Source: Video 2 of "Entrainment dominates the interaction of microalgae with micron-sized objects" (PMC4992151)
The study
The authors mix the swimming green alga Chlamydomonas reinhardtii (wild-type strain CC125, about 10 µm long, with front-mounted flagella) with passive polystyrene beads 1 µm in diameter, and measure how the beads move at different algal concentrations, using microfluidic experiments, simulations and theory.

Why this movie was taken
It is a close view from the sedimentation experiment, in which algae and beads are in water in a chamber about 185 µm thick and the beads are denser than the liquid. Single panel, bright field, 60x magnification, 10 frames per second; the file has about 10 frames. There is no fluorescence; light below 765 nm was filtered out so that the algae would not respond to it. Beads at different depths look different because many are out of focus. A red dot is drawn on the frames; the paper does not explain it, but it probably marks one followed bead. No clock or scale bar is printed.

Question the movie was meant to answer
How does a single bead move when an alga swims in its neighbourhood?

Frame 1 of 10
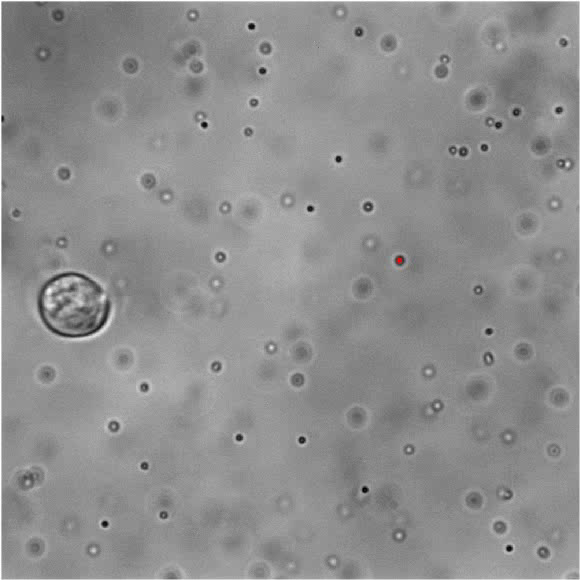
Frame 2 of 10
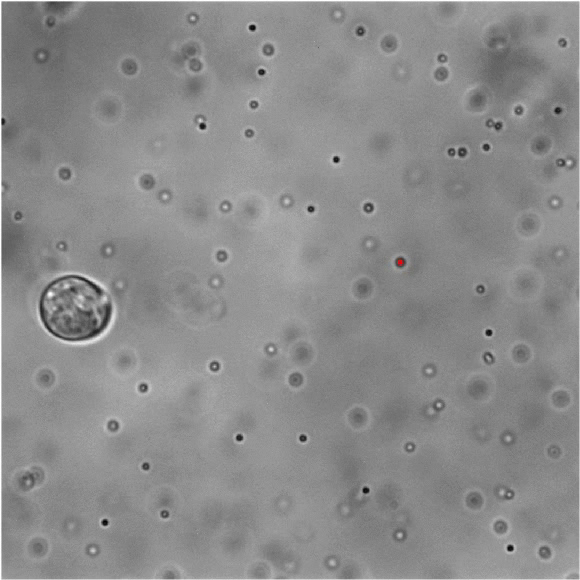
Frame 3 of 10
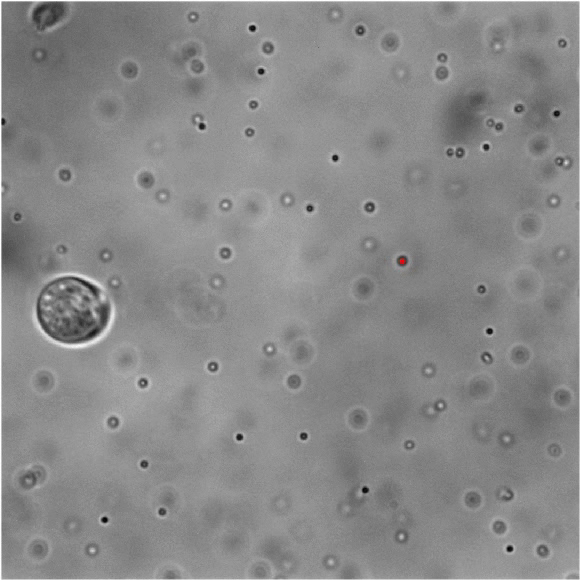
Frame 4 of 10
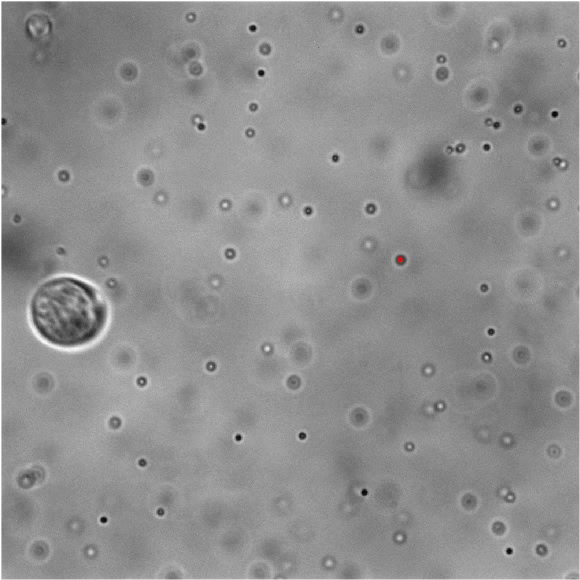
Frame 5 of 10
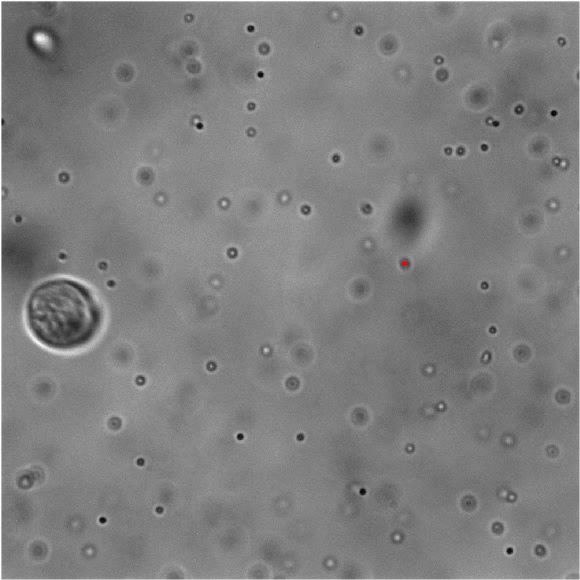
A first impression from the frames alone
Beads around the apparently resting alga move coherently: two converge and change focus together, and all reverse direction when the cell does. Seen: the two flank beads start roughly half a cell diameter apart, close steadily in nearly every frame and end overlapping. Both sharpen through about frames 5-7, then blur together. The bead above the cell creeps the same way as the drifting cell until frame 7. When the cell turns back in frames 8-10, these beads also shift back. Distant beads only jiggle. Known: independent Brownian beads should not show a monotonic approach, shared focus change and shared reversal. Inference: the cell is embedded in a lasting three-dimensional local flow long before its obvious late movement. It may be beating flagella while held or pointing along the viewing axis, or be moved by the neighbouring shadowed alga. Invisible tethers such as flagella or mucilage could also link beads and cell. This weakens the reading of a simply passive cell.

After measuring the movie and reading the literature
A slow alga's surrounding water carries beads along
In one short clip, tiny beads beside a large, apparently resting alga shift, change focus and mostly turn when the cell does while distant beads only jiggle, so the water around that cell is moving; what drives it cannot be told from ten frames.

What could not be tested comes first. There is one slow cell in one ten-frame movie, and neither of the two other movies opened shows a comparable group of beads. Depth, flagella and the driver of the motion are not resolved.

Within that limit, the first reader saw something real. The two flank beads start 37 px apart, half a cell diameter, and are 15 px apart by frame 7. None of 105 far pairs closes by even 15 px, and the strongest closing is 10.6 px. This pair was noticed because it converges, and only 2 of 7 close pairs near the cell exceed the controls, so convergence is not general. Displacement is the stronger evidence: 4 of 7 near beads in frames 1-7, and 5 of 7 in frames 7-10, move further than all 59 distant beads, and the difference survives leaving out the flank pair. Focus changes are also larger near the cell (p=0.0002), while the field drifts at most 0.2 px.

The statement that all beads reverse with the cell is too wide. Four of seven reverse, one of them only in the last frame; the lower flank bead turns by 52 degrees. The cell itself turns by 97 degrees rather than reversing. The flank beads appear to pass through focus and continue, so depth motion probably does not reverse. In frames 1-7, direction agreement between beads and cell is no better than chance.

The cell is therefore not at rest, and its surrounding water moves. Late motion along the cell's path is 24 px within 80 px, 9 px at 80-130 px and none beyond. A dragged-sphere flow predicts the right amplitude, but its fit is only moderately above chance early and no better than a uniform shift late. Weak swimming of the cell, or pushing by the alga whose shadow overlaps it in frames 8-10, remain about equally possible. Tethers are less likely, although early cell-to-bead distances stay within 7.5 px.

The paper already states that algae within about 25 um move beads by their flow in loops, and plots one. Figures on the sedimentation experiment show densities and diffusivities, not tracks near a cell. Chlamydomonas flow fields are published (PMC8758135). This is one more example of a known effect, useful mainly as a caution that a cell which looks parked may still be moving its surroundings.

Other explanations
Neighbour alga drives cell and beads, alone or with the cell (~40%): its shadow is visible from frame 2, darkens, moves from x~25 to x~61 px and overlaps the cell in frames 8-10, when cell and beads turn. A free point-force source fits better off the cell (R2 .85, .89) than on it (.66, .75), which counts against the cell alone, but the best place jumps between intervals and the fit is underdetermined.
Tethers (flagella, mucilage) (~8%): for, cell-to-bead distance changes by at most 7.5 px in frames 1-7 (7 of 7 beads); against, it changes by -25 (D) and +23 px (G) later, B-C spacing shrinks, beads on several sides take part, no thread is seen. Not excluded for A, B, C.
Passive sinking dragging beads (~5% as sole cause): Stokes estimate ~5 um/s suits the early focus change (inference), but gravity along the view cannot give sideways drift or the late turn.
Brownian chance (<2%) for displacement size; chance is not excluded for step-by-step coherence in frames 1-7.
Stage or focal drift (<2%).
Bulk convection (<3%): effect is local; authors report none.

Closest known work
Nearest: PMC4992151 (source, opened): algal flow moves 1 um beads within ~25 um in loop-like paths. Same: beads moved without contact, partly returning. Different: single beads and passing algae, not several beads round one slow cell. PMC8758135 (opened, keyword passages): tracer flow round Chlamydomonas with puller inflow along the axis, ejection sideways, lateral vortices, stagnation point; different: planar, confined swimmers, 200 nm tracers. It cites Drescher 2010 and Guasto 2010 (not opened). Left as new: only this single example of a slow cell with co-moving neighbours. Eight searches of open titles and abstracts found no report of it, which is weak evidence.

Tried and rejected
Stage drift and focal drift rejected. Negative or indecisive: direction coherence of the seven near beads in frames 1-7 is 0.29, inside the far local 95% level of 0.48; in 7-10 it is 0.88, above the 95% level 0.75 but below the far maximum 0.93. Step cosine in frames 1-7 overlaps controls. Only 2 of 7 close near pairs converge beyond controls. Sphere model no better than uniform shift in 7-10 and between 95% and 99% null in 1-7. Point-force localisation underdetermined. First cell segmentation unstable, replaced by circle fit. Movie 3 tracking gave an unreliable cell position, not used. Positive control: the marked entrained bead shows as a large shift.

